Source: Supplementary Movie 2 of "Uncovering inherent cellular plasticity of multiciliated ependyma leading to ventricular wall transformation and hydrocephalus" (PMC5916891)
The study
The authors study multiciliated ependymal cells, the glial cells that line the brain ventricles of mice, and ask whether their mature state is fixed. They test the role of the transcription factor Foxj1 and of culture conditions, including serum and growth factors.

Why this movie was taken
It is the high-serum half of a pair; a companion movie shows the control medium (2% serum). The sample is a living wholemount of the lateral ventricle wall from a foxj1CreERt2/+; R26R-tdT mouse, given tamoxifen at postnatal day 7 and imaged from day 14, kept on a membrane insert at 37 °C in medium with 10% serum, EGF and bFGF. The single channel, shown in grey, should be tdTomato, which permanently marks cells in which the Foxj1-driven CreER was active, intended to be ependymal cells; unlabelled cells are not seen. One panel, one image per hour, 60 h in total. No clock or scale bar is visible in the frames supplied.

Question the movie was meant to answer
How do the shape and arrangement of labelled ependymal cells compare over time in high-serum medium, and do they stay the same or differ?

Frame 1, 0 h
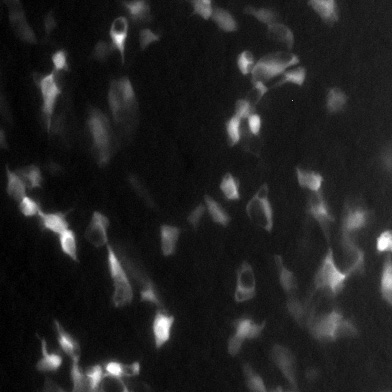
The ventricle wall is lined by ependymal cells, a single-layered glial epithelium joined by apical junctions. Each normally carries a tuft of motile cilia that helps move cerebrospinal fluid. In other work, Foxj1 drives the motile-cilia programme, and mature ependymal cells are regarded as postmitotic. This experiment probes whether that identity, and the epithelial form that goes with it, holds when serum and the mitogens EGF and bFGF are supplied. Because tdTomato marks cells by past Foxj1-CreER activity, a cell stays visible even if it later loses Foxj1 or its cilia; the label therefore reports origin, not present identity.

At the start, labelled cells form a sparse mosaic, singly or in short chains and clusters; the dark spaces between them probably hold unlabelled cells. Many are compact and blocky or polygonal, as expected of an epithelium, but others taper into points or short processes that reach neighbours, so the population is not a uniform cobblestone. Those shapes could reflect squeezing between unlabelled neighbours, tissue tension, an early response to explanting, or labelled non-ependymal cells. Several cells have a dark oval interior, possibly a nucleus low in tdTomato or a vacuole. Cilia are unlabelled, and a single frame cannot show movement, so this is the baseline for shape and arrangement.

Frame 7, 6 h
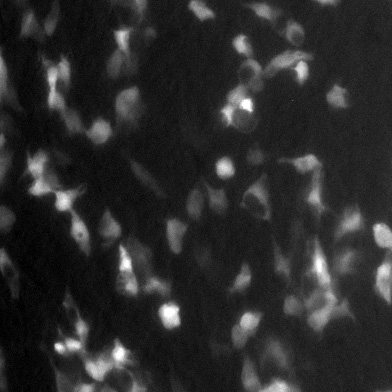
The labelled cells are already remodelling their shapes, but as a group they have not converted to one new form. Some become compact: a polygonal cell near the centre rounds up, and an elongated cell on the left shortens into a near-round body between about 2 and 4 h. Others draw out, as a broad, branched cell on the right becomes a spindle. Changes this fast suggest actomyosin and adhesion remodelling, driven by serum, growth factors or explant injury; this movie alone cannot separate them.

The left chain bends and shortens yet stays largely connected. Most labelled cells are also carried the same way, toward the top of the field, by roughly a cell body, while the left and right sides draw toward each other. Such shared displacement means the whole wall is shifting and probably contracting, so cells entering at the left edge need not be migrating on their own.

Some dark interiors fill within hours while new ones appear, favouring vacuoles or wrapping around unlabelled cells over the nuclei I suggested earlier. Near the lower left, one bright body becomes two small ones by 3 h; fragmentation, blebbing and division all remain possible.

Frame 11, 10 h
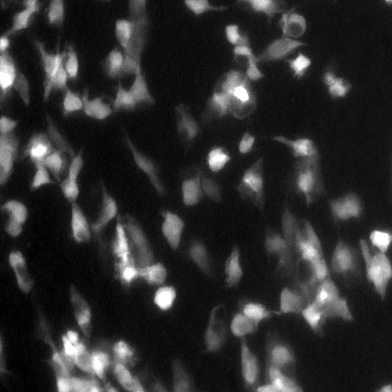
The labelled cells are still exchanging neighbours and contacts rather than settling into one shape. In the upper left, a rounded cell becomes angular, and the gap to the broader cell beside it closes by about 8 h, joining separate groups into a continuous arc. That broader cell resolves into two bodies, but it already looked layered at 6 h, so overlapping cells sliding apart is more likely than division. Just below, a chain cell elongates along its looped process, suggesting that protrusion guides how the body reshapes.

Rounding proves reversible: the compact central cell becomes angular again without visibly splitting, while the bright one lower down stays compact throughout. Neither behaves like a brief mitotic rounding. The large dark interior of the triangular central cell fills over 9–10 h, yet the ring-shaped cell persists, so these hollows may have different causes.

Left-edge cells keep moving inward, consistent with continuing tissue contraction. Widespread brightening could be reporter accumulation or focus, and it cannot indicate renewed Foxj1 activity.

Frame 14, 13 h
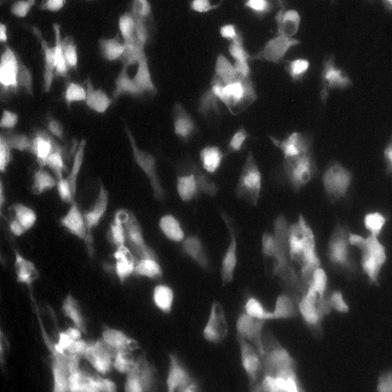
The labelled cells are now probing and switching their contacts, and the direction of their processes is not fixed. The slender cell right of centre puts out a curved process toward a dim neighbour at 11 h, loses it by 12 h, and has a long process on its opposite side by 13 h. That rapid reversal fits local actin protrusion better than passive stretching alone. Nearby, an angular cell smooths into an oval, so the population still shows no single shape change.

Contacts also rearrange: beaded cells in the upper chain join into a continuous strand, and at upper left two cells meet around an opening, probably over an unlabelled neighbour. The large opening in the right-hand cluster mostly closes by 13 h, as intercellular gaps could.

Smaller round hollows appear and shift hourly inside the broad cell above that cluster, making vacuoles more plausible there; EGF-stimulated macropinocytosis is one possible source. No division is clear.

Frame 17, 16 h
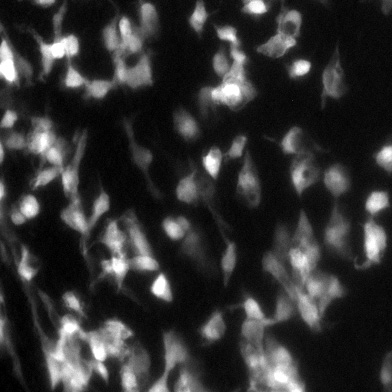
The labelled cells are increasingly extending processes, so the balance shifts from rounding toward tapered, branched forms, though blocky and oval cells remain. Left of centre, the bright, vacuolated body of the chain sends out processes from 14 h and is star-shaped by 16 h. The small ring at its tip disappears by 15 h, as expected if a vacuole or bleb collapses or its membrane is reused during spreading. The bright cell below, compact until now, draws to a point by 15 h, and at upper right a stubby, branched cell becomes a spindle with opposing tips. Actin-driven protrusion with weakened lateral adhesion probably underlies this, as in an early motile or mesenchymal-like state, but junctions are unlabelled.

Outgrowth also makes contacts: by 16 h the slender central cell's process seems to bridge to a dim cell above it. Beside it, an oval cell resolves into two unequal bodies at 16 h; division or an overlapping neighbour is possible.

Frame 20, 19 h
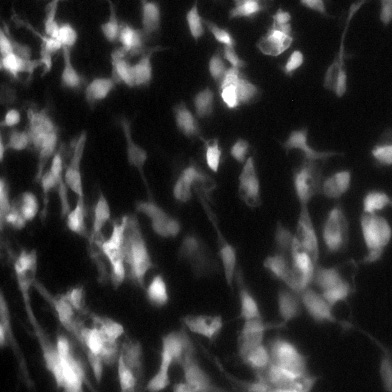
The labelled cells are now polarising: several favour one long process, and contacts stretch over longer distances, though compact cells persist. The upper-right spindle has lost its lower tip by 17 h and lengthens its upper process severalfold by 19 h, while its body stays nearly in place. Extension without body advance suggests actin- and microtubule-supported outgrowth rather than completed migration. From the right-hand cluster, a thin process emerges by 17 h and nears a dim cell at the edge by 19 h, perhaps to probe or adhere.

The star-shaped chain cell withdraws its side processes by 18 h and lies lengthwise beside its elongated neighbour, so that branching was transient; shared tension or contact guidance could align them.

The two-lobed oval cell becomes one tapered body by 18 h and elongates toward the dim cell's process above it, making the division I considered at 16 h less likely. Still, no uniform fate is evident.

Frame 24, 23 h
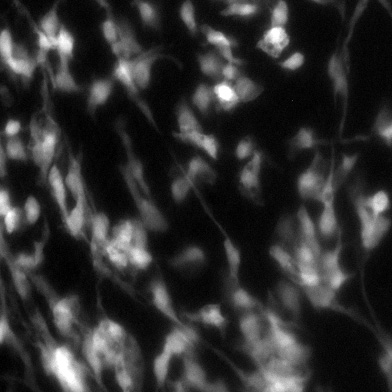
The labelled cells are now building long processes that link distant neighbours, and bipolar forms are becoming common. The upper-right spindle grows a new lower process by 22 h that is long by 23 h, while its body barely moves, so the one-sided polarity I described at 19 h was temporary. In the right-hand cluster, the oval cell gains a thin upper connection by 20–21 h, and this becomes a long upward process by 23 h. Its anchorage may have come from a neighbouring cell it touched first.

Near the right edge, looped filaments give way by 22 h to one smooth strand running downward, as if slack contacts come under tension. The bright compact cell left of centre also draws out into a spindle, and at upper left a tapered process extends between 21 and 23 h. Many processes share a similar diagonal, suggesting common tension or guidance along unlabelled tissue. Clusters persist, so loosening is uneven; elongation alone cannot show whether ependymal identity is lost.

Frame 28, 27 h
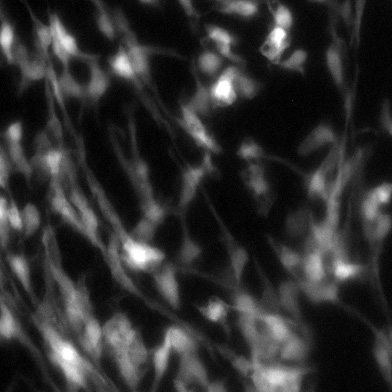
The labelled cells are now gathering into long parallel strands, so order is emerging at the tissue scale even though individual shapes still differ. On the left, thin processes and elongated bodies line up into a nearly continuous diagonal tract by 26–27 h, and a cell below it extends a process along the same direction. Shared tension and contact guidance would both align cells this way.

Beside the tract, the lobed cluster condenses between 24 and 26 h into one bright, pointed mass. Contraction would thicken it and concentrate tdTomato in projection, so brightening need not mean new expression.

Links are also exchanged. At centre, a blocky cell pair becomes a spindle whose lower process reaches a dim cell by 26–27 h, and a curved process spans to the right-hand cluster. The horizontal link above that cluster is largely lost, leaving a bent, elongated cell. At upper left, neighbours bridge around a rounded gap. Compact cells remain near the top, so remodelling is still uneven.

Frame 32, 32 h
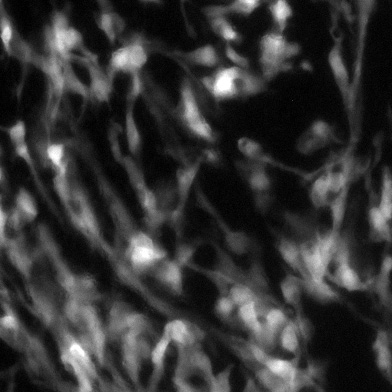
The labelled cells keep their common alignment while the left tract fills out, thin processes giving way to broad, band-like bodies. On the lower left, labelled area grows gradually from about 43% to 50% of the tissue between 27 and 32 h, so spreading on a substrate or neighbouring cells is likely, with brightening or added overlapping cells also possible. The whole field snaps into sharper focus between 30 and 31 h, so forms that first stand out then, such as the arched band of the large granular cell and the spindle below the bright pair at upper left, may have been revealed rather than newly made.

Some links prove durable. The curved central process still reaches rightward and by 31 h can be followed into the vertical strand, keeping its small, rounded, hollow end at the centre.

The opposite happens at lower right, where a broad mass shows a ring-like outline at 31 h and several rounded bodies by 32 h. Refocusing helps to show the bodies, but their rearrangement between two equally sharp hours is real; loss of cohesion or cell separation would explain it, and division and degeneration also remain possible.

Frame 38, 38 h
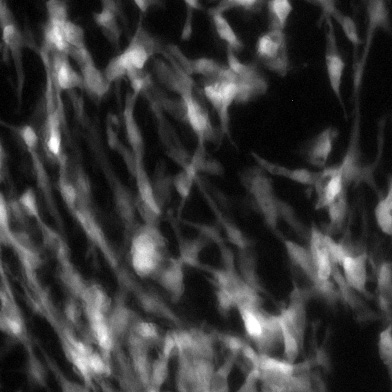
The labelled cells are strengthening their spindle and strand organisation, mostly by redistributing their bodies along existing processes. The curved central process shows this best: its hollow, rounded end tapers by 34 h while its bulk thickens toward the right-hand strand by 38 h, as if actomyosin pulls cytoplasm, and perhaps the nucleus, along an anchored path.

On the lower left, the broad bands resolve into parallel strands with clearer gaps between them, although the labelled area does not shrink. The cells therefore seem to gather into bundles rather than retract, and the alignment outlasts the change. The rounded bodies at lower right have given way to larger angular cells by 36 h; respreading now fits better than the degeneration I raised.

Contacts still turn over. The upper-right spindle gains a separate lower tip as its junction with the long strand opens. The bright vacuolated cell near the top loses its hollow by 34 h and sends down a thread, faint at 33 h, that almost meets the curved cell's tip at 36 h, then thickens and forks by 37–38 h without a lasting link. The pointed central mass instead smooths into an oval by 38 h; contraction or pre-mitotic rounding could do this, but no division is seen.

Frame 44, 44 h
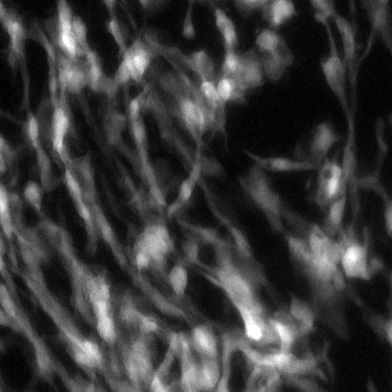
The labelled cells keep the aligned, elongated organisation and now mostly slide, reconnect and reshape within it. On the left, a single strand of the tract resolves into two offset parallel tips by 41–44 h, as if overlapping cells shear past each other along a shared track. Near the centre, a short cell body draws into a spindle whose lower end meets a neighbouring strand's tip by 41 h and stays there, while the angular cell below becomes a long, broad polarised body.

Body movement along processes runs both ways: the curved cell's bulk shifts back from the right-hand strand by 43–44 h, so the advance I described at 38 h was not committed migration. The upper-right spindle also rejoins the long strand.

The rounded oval mass becomes notched and lobed from 40 h without splitting, which weakens pre-mitotic rounding. A broad cell near the top separates into two small, similar bodies between 38 and 40 h. It was already lobed by about 33 h and passes through no single rounded stage, so overlapping neighbours pulling apart is more likely than division, though an hourly record could miss a quick one.

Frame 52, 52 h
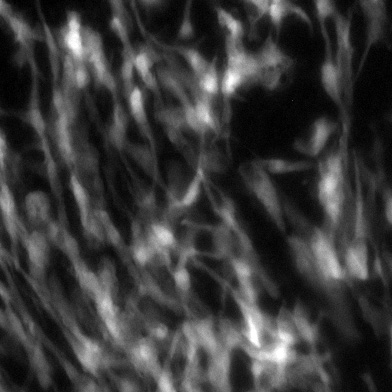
The labelled cells keep their strand-like organisation, while remaining compact groups loosen into separate bodies joined by thin processes. The lobed central mass shows this: one side brightens by 47 h, and by 51–52 h it has become two unequal bodies with fine extensions. That gradual, asymmetric separation fits overlapping cells losing cohesion better than division, so this was probably never one rounded cell as I suggested at 38 h. Below it, the small oval cell becomes linked to a branched process by 51 h, and the broad polarised cell narrows to a slender body with its tip still anchored, as expected if cytoplasm redistributes under tension.

Hollows also turn over, and one now shows how it forms. Near the top, a rounded cell becomes angular by 45 h; by 49 h an arm arches around an unlabelled space, closes it into a ring by 50 h, and only small hollows remain by 51–52 h. Wrapping around a space or unlabelled neighbour explains this better than an internal vacuole. The right-hand cell largely fills its hollow and lengthens into a spindle over 48–51 h, whereas a left-side cell becomes a round, hollow body by 49 h. Beside the long strand, the horizontal link toward the right edge fades from about 49 h while a new vertical strand rises next to it, so contacts stay provisional even though alignment persists.

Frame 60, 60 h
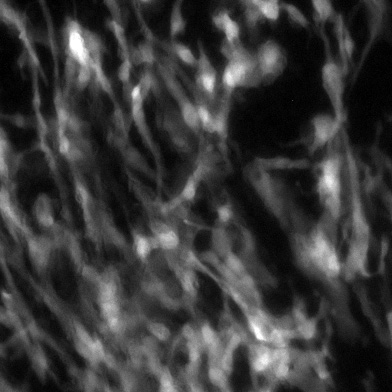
The labelled cells end the movie still elongated and aligned, but their shapes remain reversible. Below centre, a thin process stands out by 53 h as a curved cable parallel to its neighbour; the whole field sharpens at that hour, so real thickening is uncertain. The gap between the two then largely closes by 59–60 h, as if cells bundle along shared, tensioned tracks. Meanwhile, the slender cell's upper end is left as a small rounded body by 57–59 h, probably after losing its anchorage. Near the top, the irregular, vacuolated cell also smooths into a rounded body by 57–60 h; retraction or stress could explain this, and no division follows.

The two central bodies I described at 52 h blur into one granular mass, then reappear by 59 h as compact bodies joined by a bridge, so that separation was not final; overlap or late division could produce this.

Overall, many cells have gone from a sparse, blocky mosaic to motile-looking spindles and strands, suggesting weakened epithelial organisation. In the companion 2% serum movie, labelled cells stay mostly compact and sparse for the same 60 h, so explanting alone is unlikely to cause the change; which component of the medium acts, and whether identity is lost, need separate tests and markers.

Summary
Ependymal cells normally form a single-layered epithelium held by apical junctions. Because tdTomato records past Foxj1-CreER activity, labelled cells stay visible whatever they become. At 0 h they formed a sparse mosaic of blocky cells, some already tapered. Until about 13 h they rounded, re-angled and exchanged contacts while the whole wall shifted and its sides drew together, so much of the early movement was tissue displacement rather than migration. From 14 to 23 h many extended long processes, often reversing polarity without moving their bodies, which suggests actin-driven probing. By 26–27 h bodies and processes lined up into a diagonal tract on the left, and by 38 h aligned strands filled much of the field. From then to 60 h this order persisted while individual cells slid, shuttled their bulk along processes, lost anchorage or rounded. Weakened lateral adhesion with actomyosin tension and contact guidance would explain this sequence, but junctions, cytoskeleton and forces were not imaged. No division was unambiguous.

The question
In high-serum medium, the shape and arrangement of labelled cells do not stay the same. Mostly compact cells in short chains and clusters (0 h) become a mixed population (13 h), then process-bearing and bipolar cells (23 h), and finally dense, aligned, interlinked strands (38 and 60 h). The change is uneven: rounded cells remain near the top at 60 h. In the companion 2% serum movie, cells reshape slightly but stay mostly compact, sparse and without common alignment for 60 h. Since both are explants, the medium rather than explanting is the likely cause, although each movie shows one field and serum, EGF and bFGF were not separated. In vivo, too, injury alone did not make Foxj1-expressing ependymal cells supply new cells (PMC5789075). Loss of ependymal identity or cilia cannot be judged from tdTomato.

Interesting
First, labelled cells cover about 10% of the field at 0 h, 20% at 13 h and nearly 30% at 38 h, against 11% rising only to 13% in 2% serum. Tissue displacement, spreading, reporter accumulation or missed proliferation could each contribute. In another movie of this study, in the same medium, a labelled spindle rounds up for about one hourly image and then yields two cells, so division can occur and is easily missed at this rate; I found no clear case here. EdU with Ki67, a nuclear reporter and faster, wider-field tracking would separate these.

Second, strand alignment outlasts changes in individual cells: bodies fill the left tract by 32 h and resolve into parallel strands by 38 h along the same diagonal, and overall alignment nearly doubles by 46–52 h while it falls in 2% serum. This could reflect tissue tension or an unlabelled guide such as vessels, axons or migrating neuroblasts. I am confident of the alignment, unsure of the cue; laser cuts, myosin inhibition and staining for these structures would test it.

Third, round hollows appear and vanish within hours, notably at 13 h. At 49–50 h one forms as a cell's arm closes around an unlabelled space, which favours wrapping for the larger ones. Hollow cells also occur in 2% serum, where one lasts some 20 h, so high serum is not required. EGF does stimulate macropinocytosis in other cells (PMC9012786), and that or stress vacuoles may still explain the small, fast ones. Fluorescent dextran uptake, a membrane marker and EGF withdrawal would distinguish them.

